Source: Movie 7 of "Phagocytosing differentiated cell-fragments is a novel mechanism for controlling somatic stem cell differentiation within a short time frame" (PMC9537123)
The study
The authors give human Muse cells (SSEA-3-positive cells sorted from bone marrow mesenchymal stem cells) and other somatic stem cells fragments of dead differentiated cells, and examine uptake and lineage-marker expression in culture and in injured tissue.

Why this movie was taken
It is the live in vivo experiment. A focal stroke was made in the parietal cortex of a GFP-expressing mouse with endothelin-1; 24 h later human Muse cells were injected at the same spot and filmed by multiphoton microscopy. Green: host mouse tissue (GFP). Red: injected Muse cells (mCherry). Cyan/blue: CFP driven by the NEUROD1 promoter, a neural-lineage reporter. Left: fluorescence in 3D; right: Imaris surface rendering of the same field, with changed colours (the salmon surface overlies the large green structure; cyan surfaces appear to be CFP; thin outlines appear to be red cells). The matching figure gives 10 to 14.5 h after injection; no clock is printed. Axes are probably in µm.

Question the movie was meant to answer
How do the injected cells and host material relate over time, and does reporter signal change in any cells?

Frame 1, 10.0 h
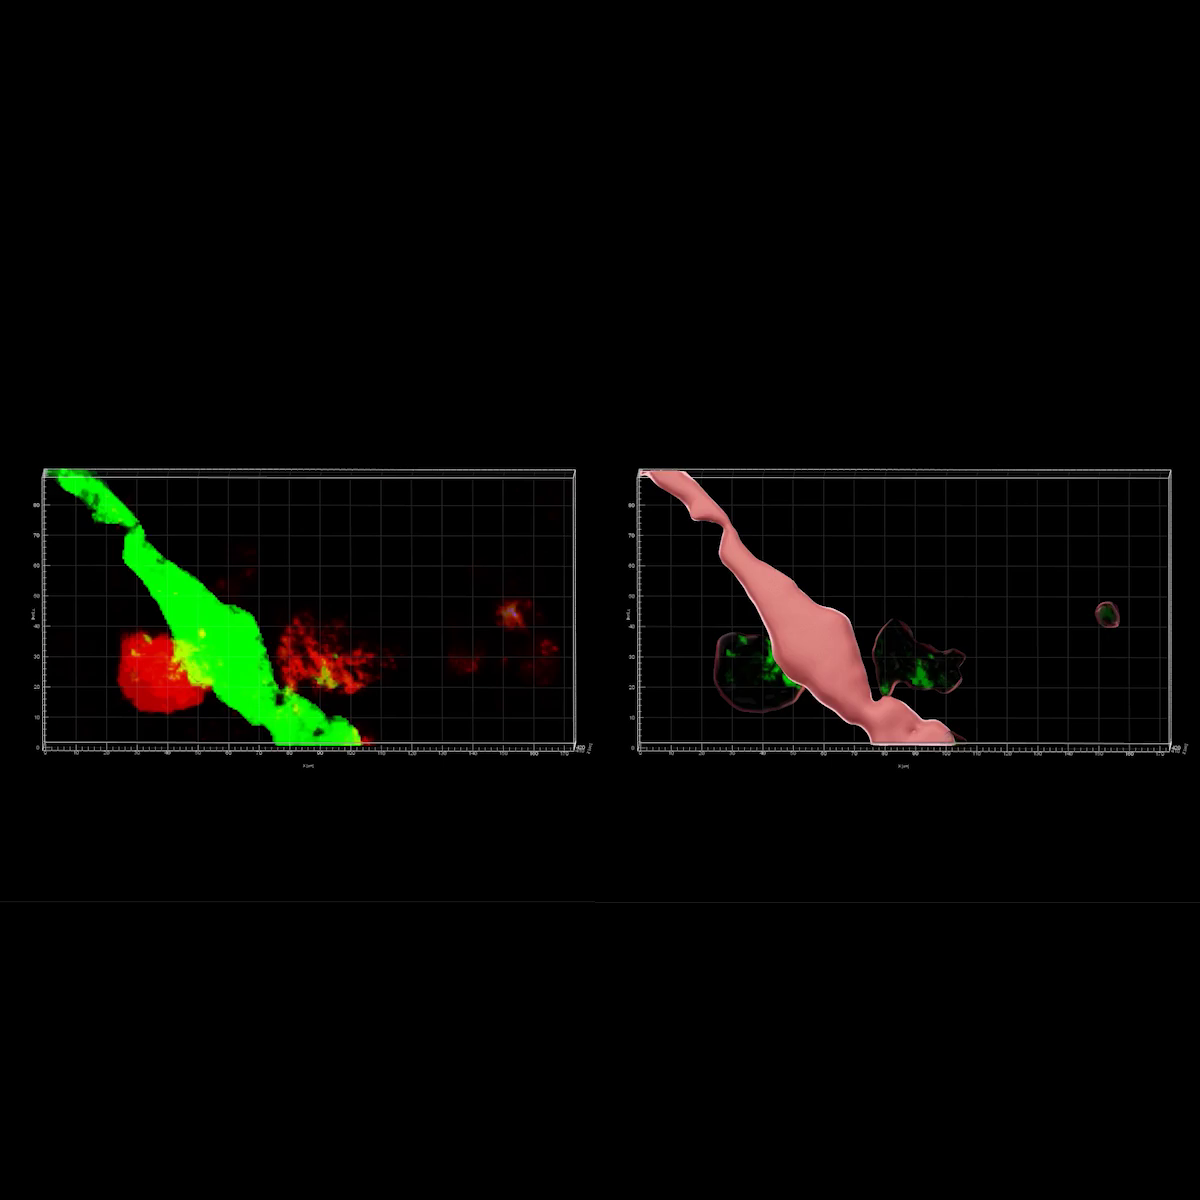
Endothelin-1 constricts cortical vessels, so the parietal tissue here has been starved of blood and should contain dying GFP-expressing neurons, glia and vascular cells. Human Muse cells carrying mCherry were placed into that damage. The authors' idea is that such stem cells engulf debris from dead differentiated cells and that factors in it, including transcription factors, steer them toward the lost lineage (PMC11983611). CFP from the NEUROD1 promoter would report a neural programme switching on.

At 10 h, two large mCherry bodies, each about 25–30 µm across, flank a continuous GFP-positive host structure more than 100 µm long. Its identity is uncertain: a vessel or a swollen cell process are both possible. One Muse cell is compact and rounded and lies against the host structure, with mCherry and GFP overlapping along their border; the other is patchier and ragged, either an irregular cell or a damaged one. Both hold GFP specks without matching CFP, consistent with host fragments already taken up and less like broad autofluorescence, although surface attachment or overlap in depth could look the same. Neither cell shows detectable NEUROD1-promoter activity yet. A much smaller mCherry body, well away from the host structure, does carry a spot of CFP; it may be a cell fragment, a partly imaged cell or autofluorescent debris.

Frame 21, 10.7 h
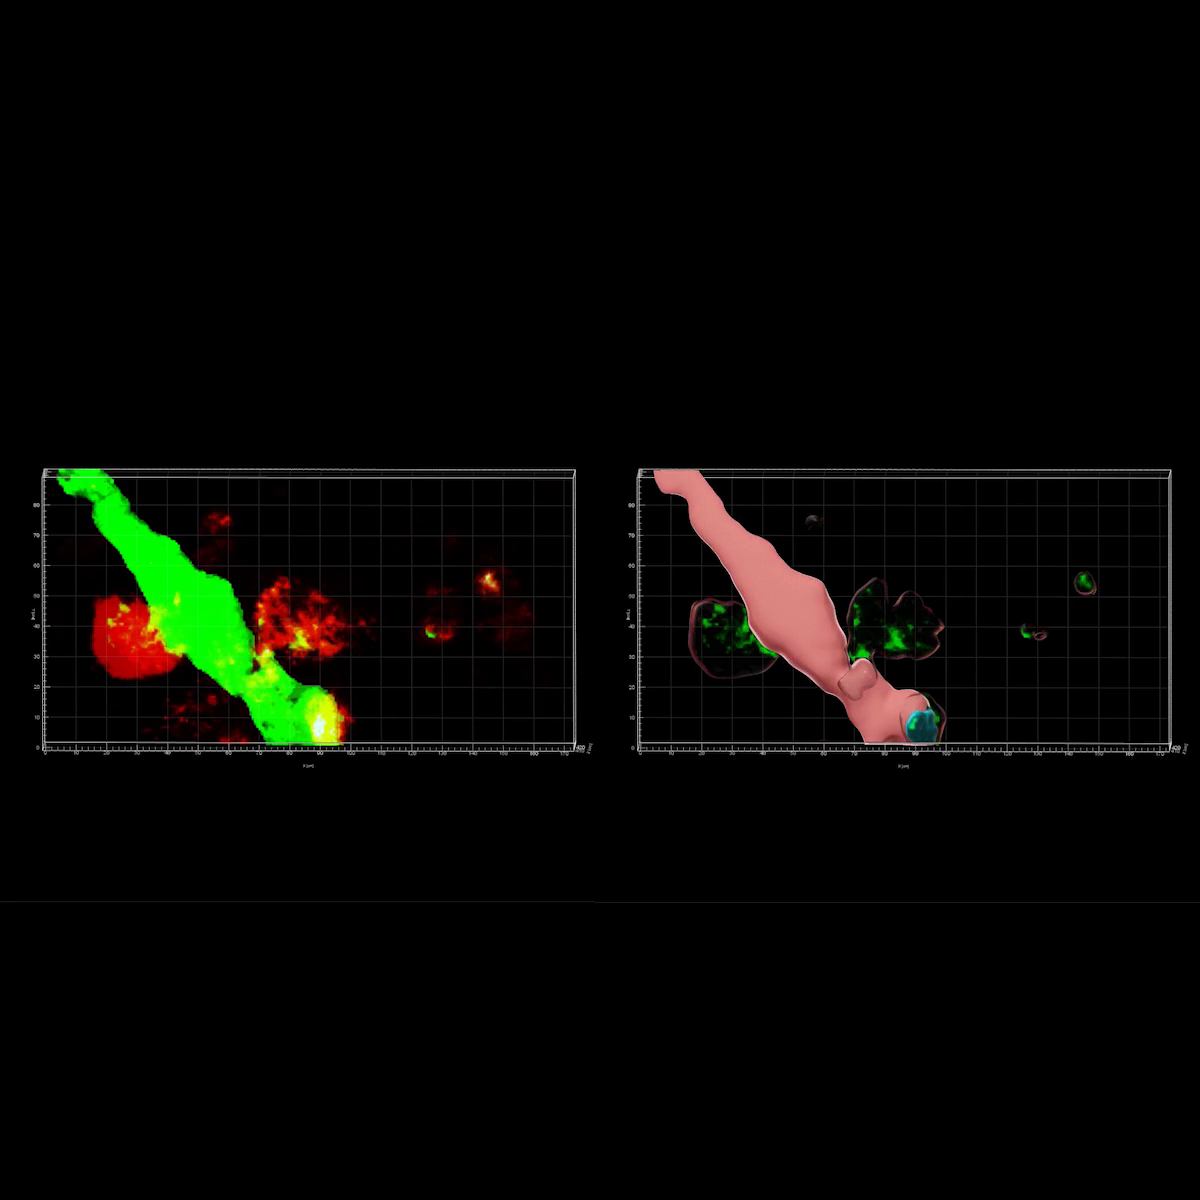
A third Muse cell, or part of one, now lies at the lower end of the host structure and carries mCherry, GFP and CFP together, making it the best candidate so far for a cell with an active NEUROD1 promoter. Its CFP surface persists from about 10.3 h and enlarges, but host structure and Muse cells have all shifted together by about 13 µm, bringing this body in from the field's edge. It may therefore have switched on earlier, unseen. GFP bleed-through is an unlikely source, because the far brighter host structure shows almost no CFP.

The compact Muse cell has a CFP surface from 10.2 to 10.5 h that is gone at 10.7 h, yet the fluorescence there holds only a few faint specks. CFP is usually stable for many hours, so this probably reflects signal at the rendering threshold rather than a promoter turning on and off. The ragged cell has similar trace CFP specks at 10.5–10.7 h with no surface drawn, so surfaces alone are a poor guide to weak expression. The compact cell's GFP specks keep nearly the same arrangement, consistent with retained host fragments, though shared tissue drift would preserve overlap too. Neither large cell visibly migrates relative to the host structure.

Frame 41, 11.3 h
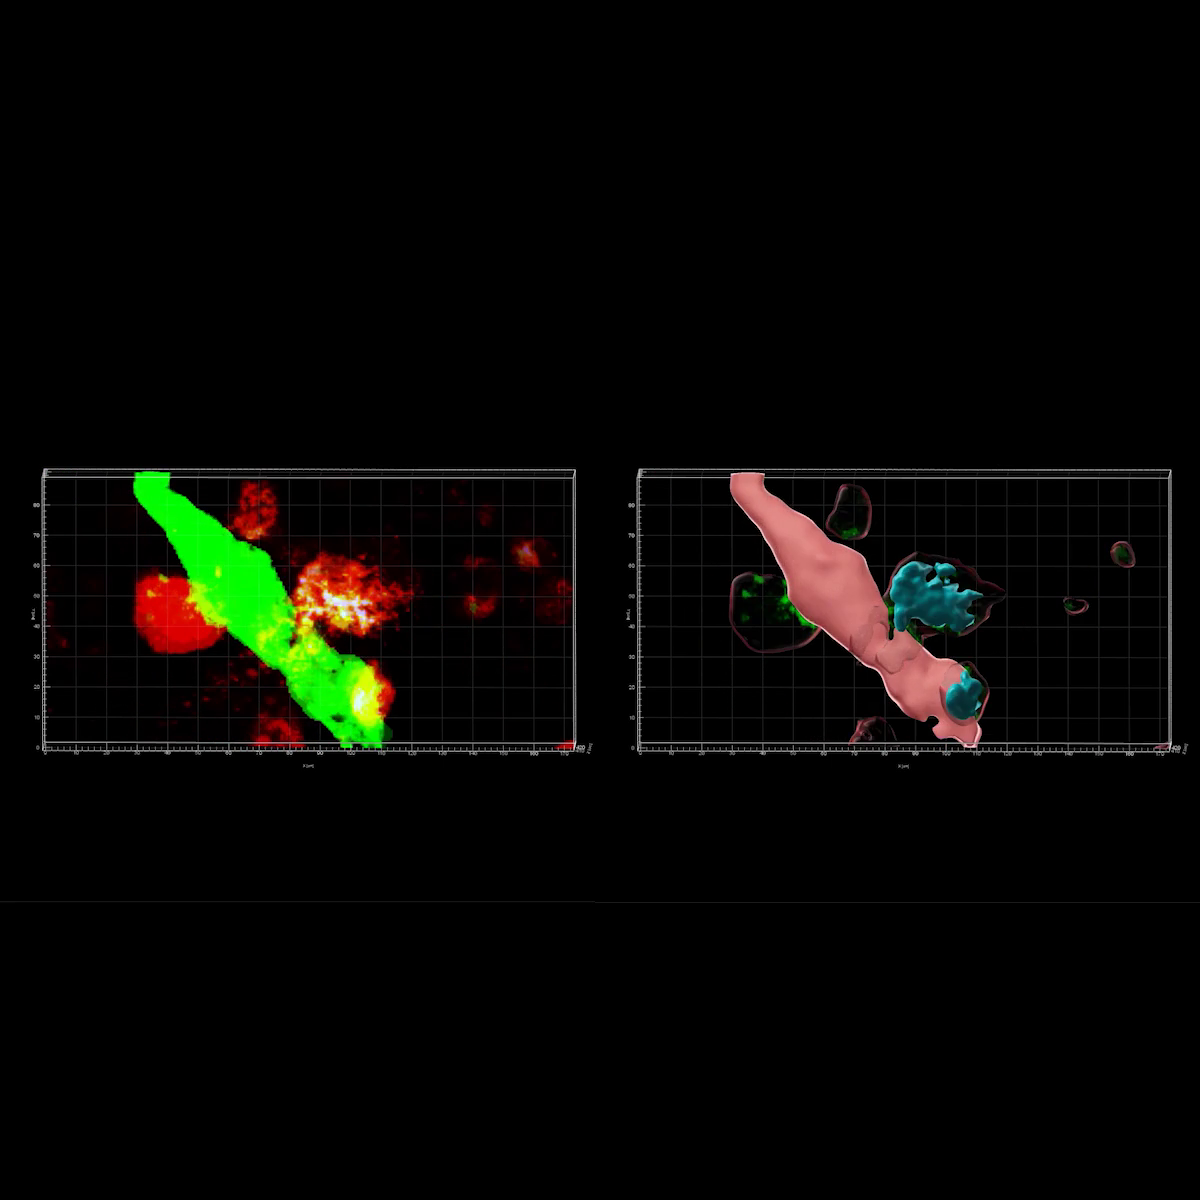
The ragged Muse cell now gives the clearest sign of NEUROD1-promoter activity. CFP strands are drawn in it from 10.8 h and spread through most of the cell by 11.3 h, while its CFP-bright area in the fluorescence climbs from about 2 to nearly 130 µm². CFP probably accumulated below the detection threshold first, and a depth shift may add to the rise, since the mCherry-bright area also grows by about 60%. Yet CFP more than doubles between 11.2 and 11.3 h while mCherry barely changes, so a real gain is likely, and a living cell fits better than the damaged one I considered earlier.

Its GFP specks were there before the CFP, the order expected if host debris prompts a neural programme, but order alone does not show cause. GFP then spreads together with CFP and in the same places, so the later GFP may be CFP light spilling into the GFP channel as much as new host material.

The third cell stays CFP-positive. The compact cell, also GFP-speckled, has a CFP surface only at 11.0–11.2 h, with almost none in the fluorescence. At 11.2 h another Muse cell with a CFP surface shows at the field's edge, then is carried out of view. Cells and host structure drift together, without clear migration.

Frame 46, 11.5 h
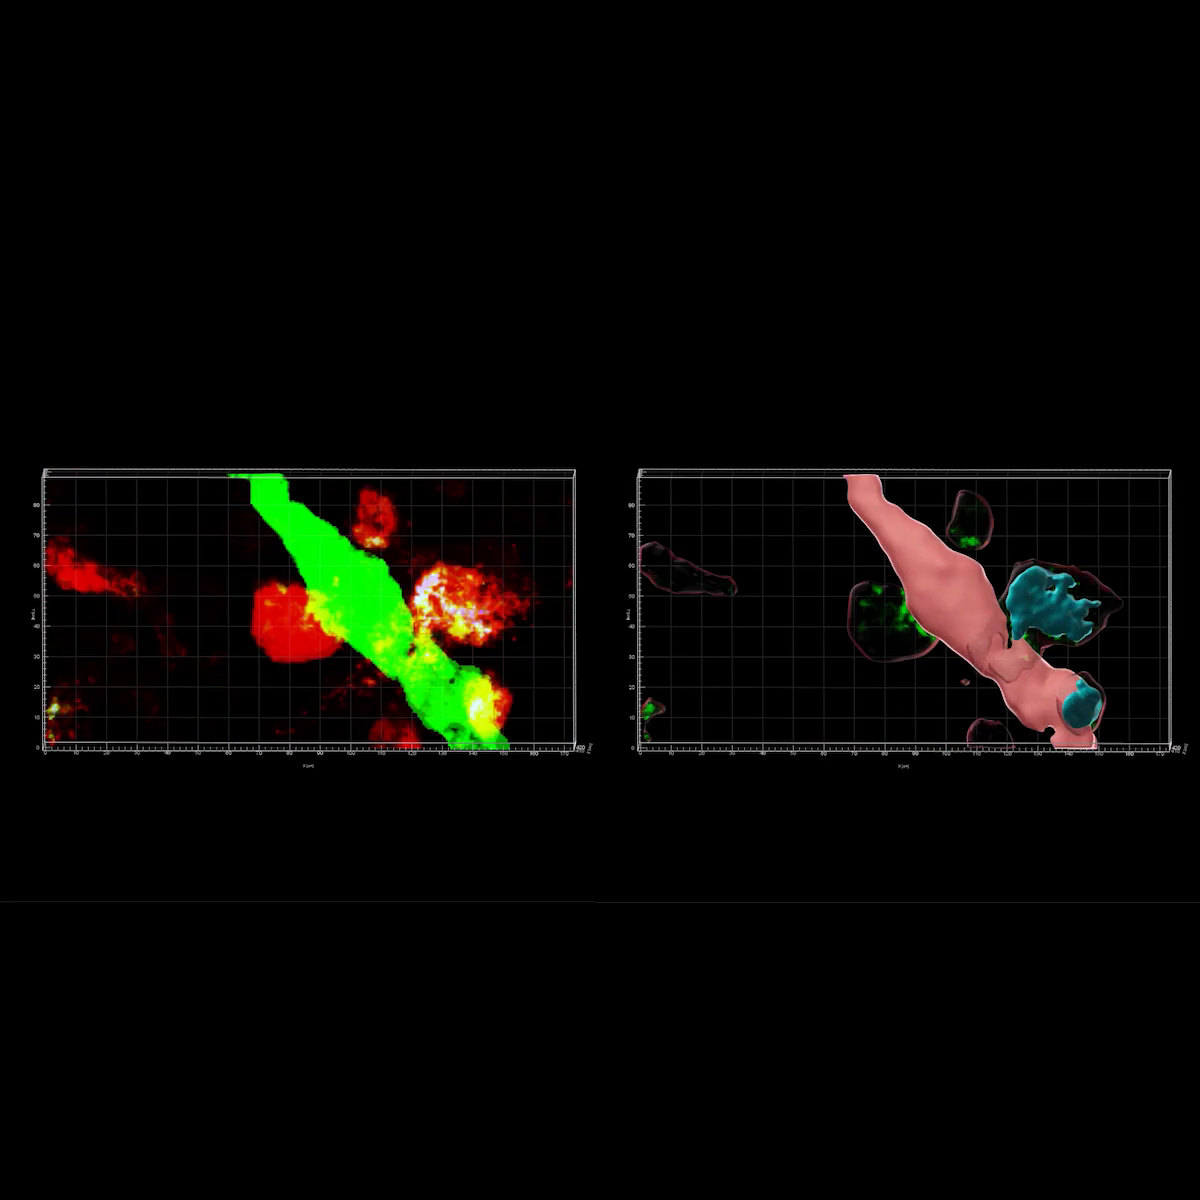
The ragged Muse cell keeps its NEUROD1-promoter signal: CFP still fills much of its body and now reaches further along the side facing the host structure, while the third cell also stays CFP-positive. Because stable CFP would remain for hours, this persistence fits ongoing or recent promoter activity but cannot show that transcription continues. Both signals survive a shift of nearly 40 µm that carries host structure and Muse cells together, so this is movement of the tissue or field rather than cell migration, and it makes brief flicker a poorer explanation.

The shift brings in an elongated, tapering mCherry cell with no clear GFP specks or CFP. The smaller Muse cell above the host structure holds GFP at the end facing that structure, and a small CFP spot already sits in the same patch in the fluorescence, though no surface is drawn there. GFP, CFP and mCherry have all strengthened in this cell together, so it may simply be coming into focus. The compact cell still holds GFP specks but lacks CFP. Host material, if internalised, is therefore not enough by itself to give detectable reporter signal at this time; amount, debris type or delay may matter.

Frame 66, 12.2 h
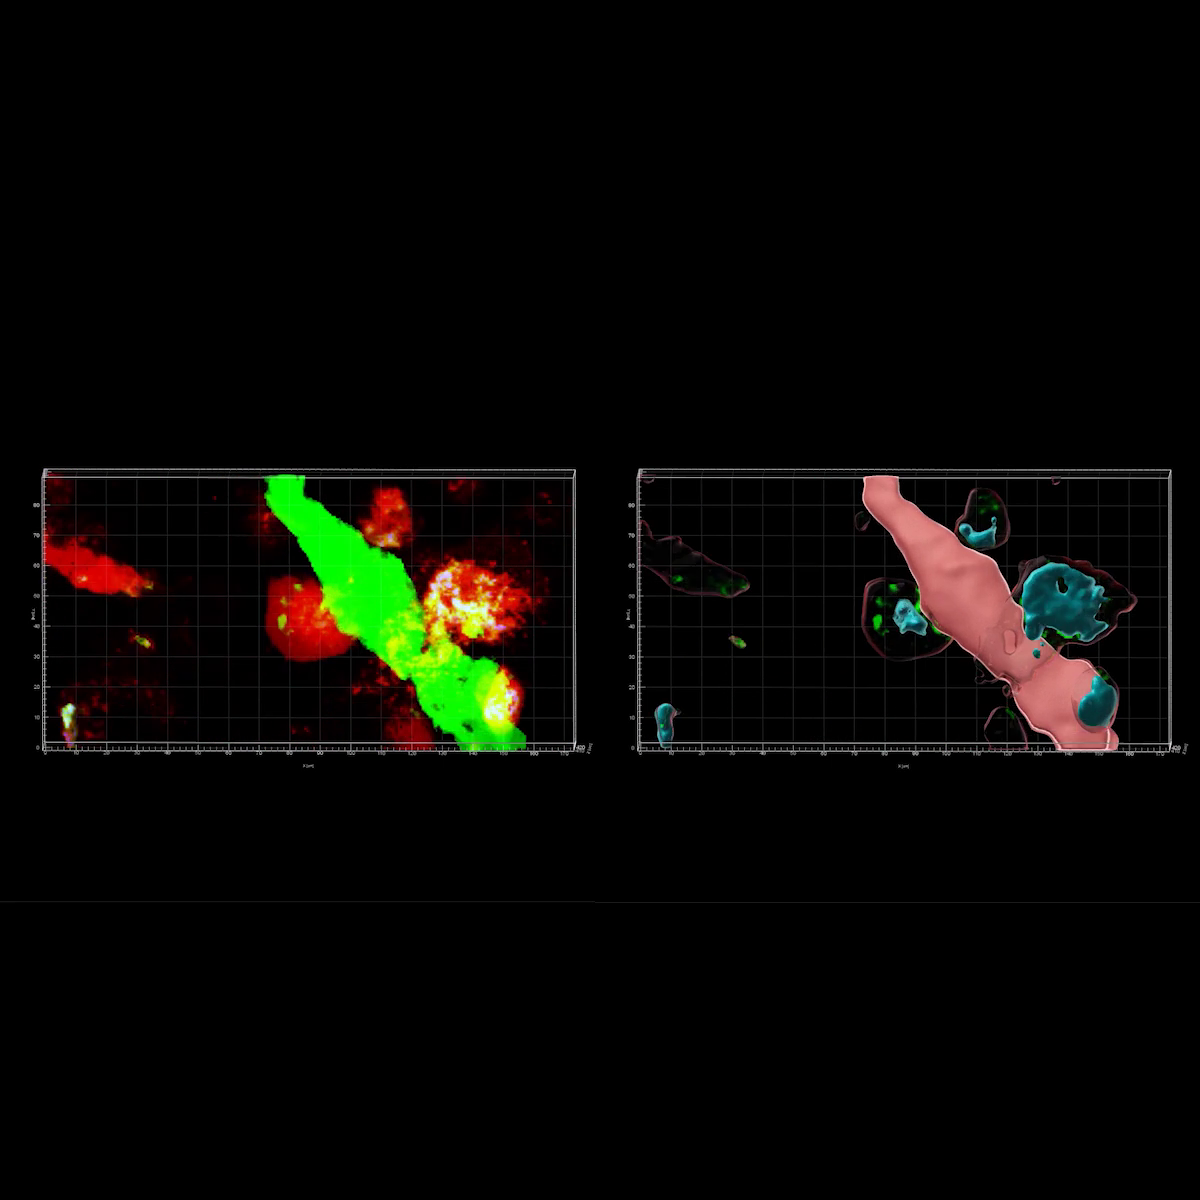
The smaller Muse cell above the host structure now probably joins those with detectable NEUROD1-promoter activity. A CFP surface is drawn from 11.7 h and kept through 12.2 h, firming up the spot seen at 11.5 h, although the fluorescence dips at 11.8 h. This does not demonstrate a delay after uptake, because its GFP and CFP emerged almost together as its mCherry brightened. The signal also stays at the GFP-rich end facing the host structure, whereas freely diffusing CFP should fill the cytoplasm. A weak, thresholded reporter could look this way, but so could autofluorescent debris.

The compact cell's CFP surface appears at 11.7 h, drops out at 11.8 h and returns at 12.0–12.2 h. The fluorescence supports only faint specks at 11.7 h and almost nothing at 12.0–12.2 h, so these returns are weak evidence of expression. Its GFP specks away from the border keep their arrangement, as retained inclusions would.

The ragged and third cells stay CFP-positive. The elongated cell now shows a few GFP specks, the brightest with a trace of CFP. Below it, small bodies carrying GFP and CFP enter the field from 12.0 h. Tissue drift still dominates movement.

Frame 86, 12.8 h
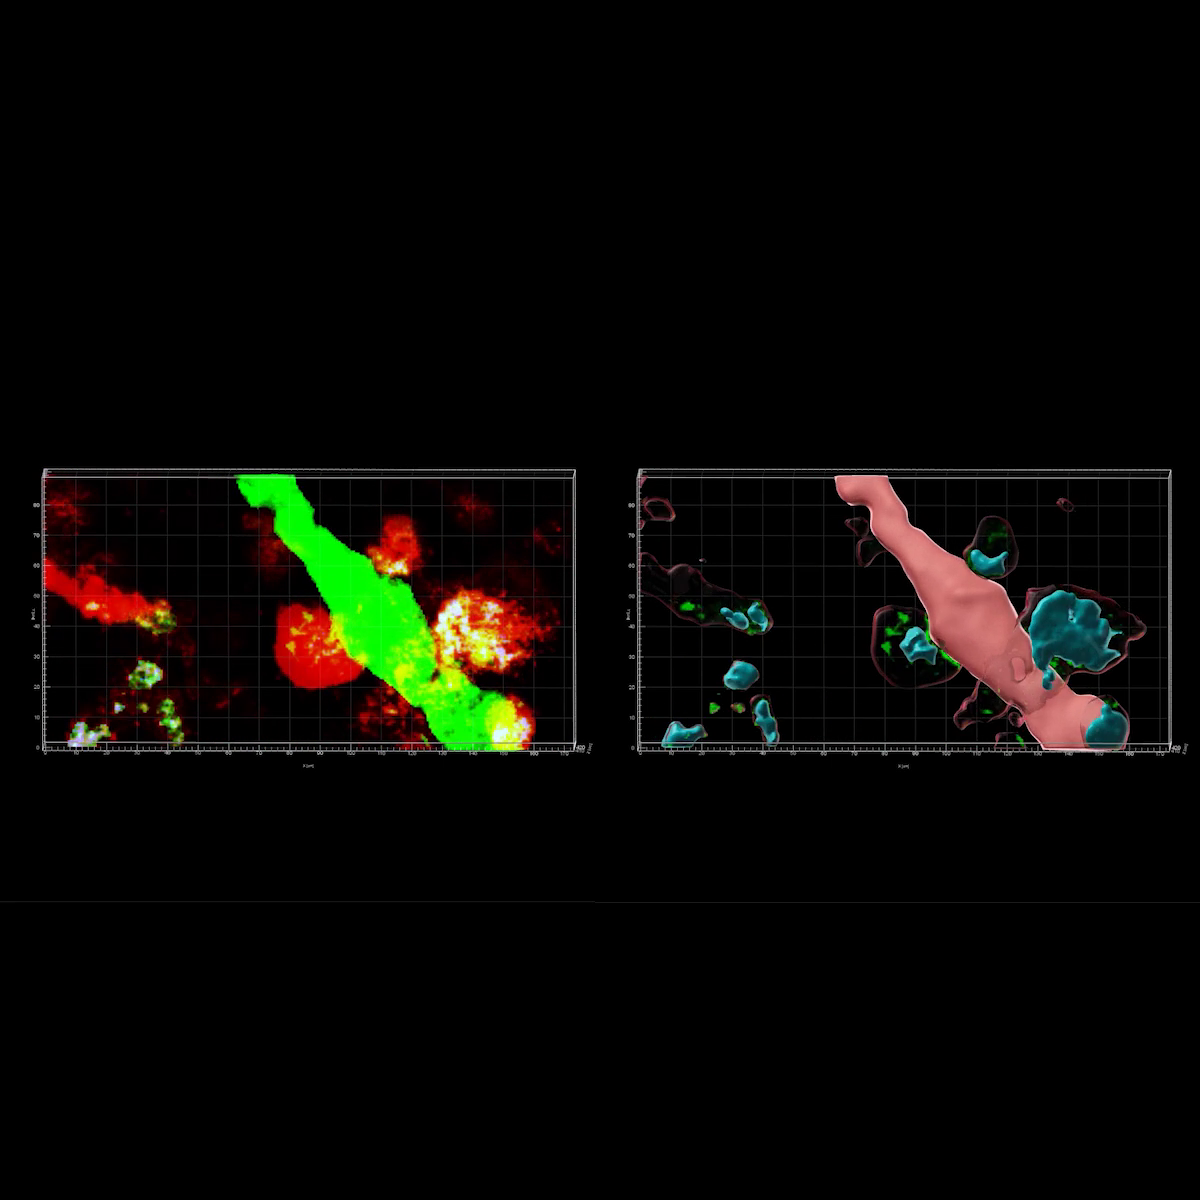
The elongated Muse cell now becomes a candidate for weak NEUROD1-promoter activity, though an uncertain one. GFP specks gather at its tapered tip, and a CFP surface appears there at 12.3 h, is lost at 12.5 h, then returns at 12.7–12.8 h. In the fluorescence, one GFP-rich inclusion farther back in the cell body also carries CFP, with no surface drawn. CFP thus sits at separate GFP-rich spots, which is not what a freely diffusing cytoplasmic reporter should give.

Nearby, a cluster of small bodies grows more prominent, carrying GFP, CFP and mCherry-channel signal at similar strength, with no obvious cell body. These may be thin parts or fragments of Muse cells, but broadly autofluorescent debris or phagocytes are plausible in ischaemic tissue: mouse microglia contain autofluorescent granules with several emission peaks (PMC8973892). They weaken the case for reporter activity wherever CFP merely tracks GFP-rich patches, including in the smaller cell above the host structure.

The compact cell shows more GFP specks, and its CFP surface still flickers over a few faint specks of signal. Its mCherry has also brightened since 12.2 h, so a depth shift could explain this without new uptake. The ragged and third cells remain steadily CFP-positive.

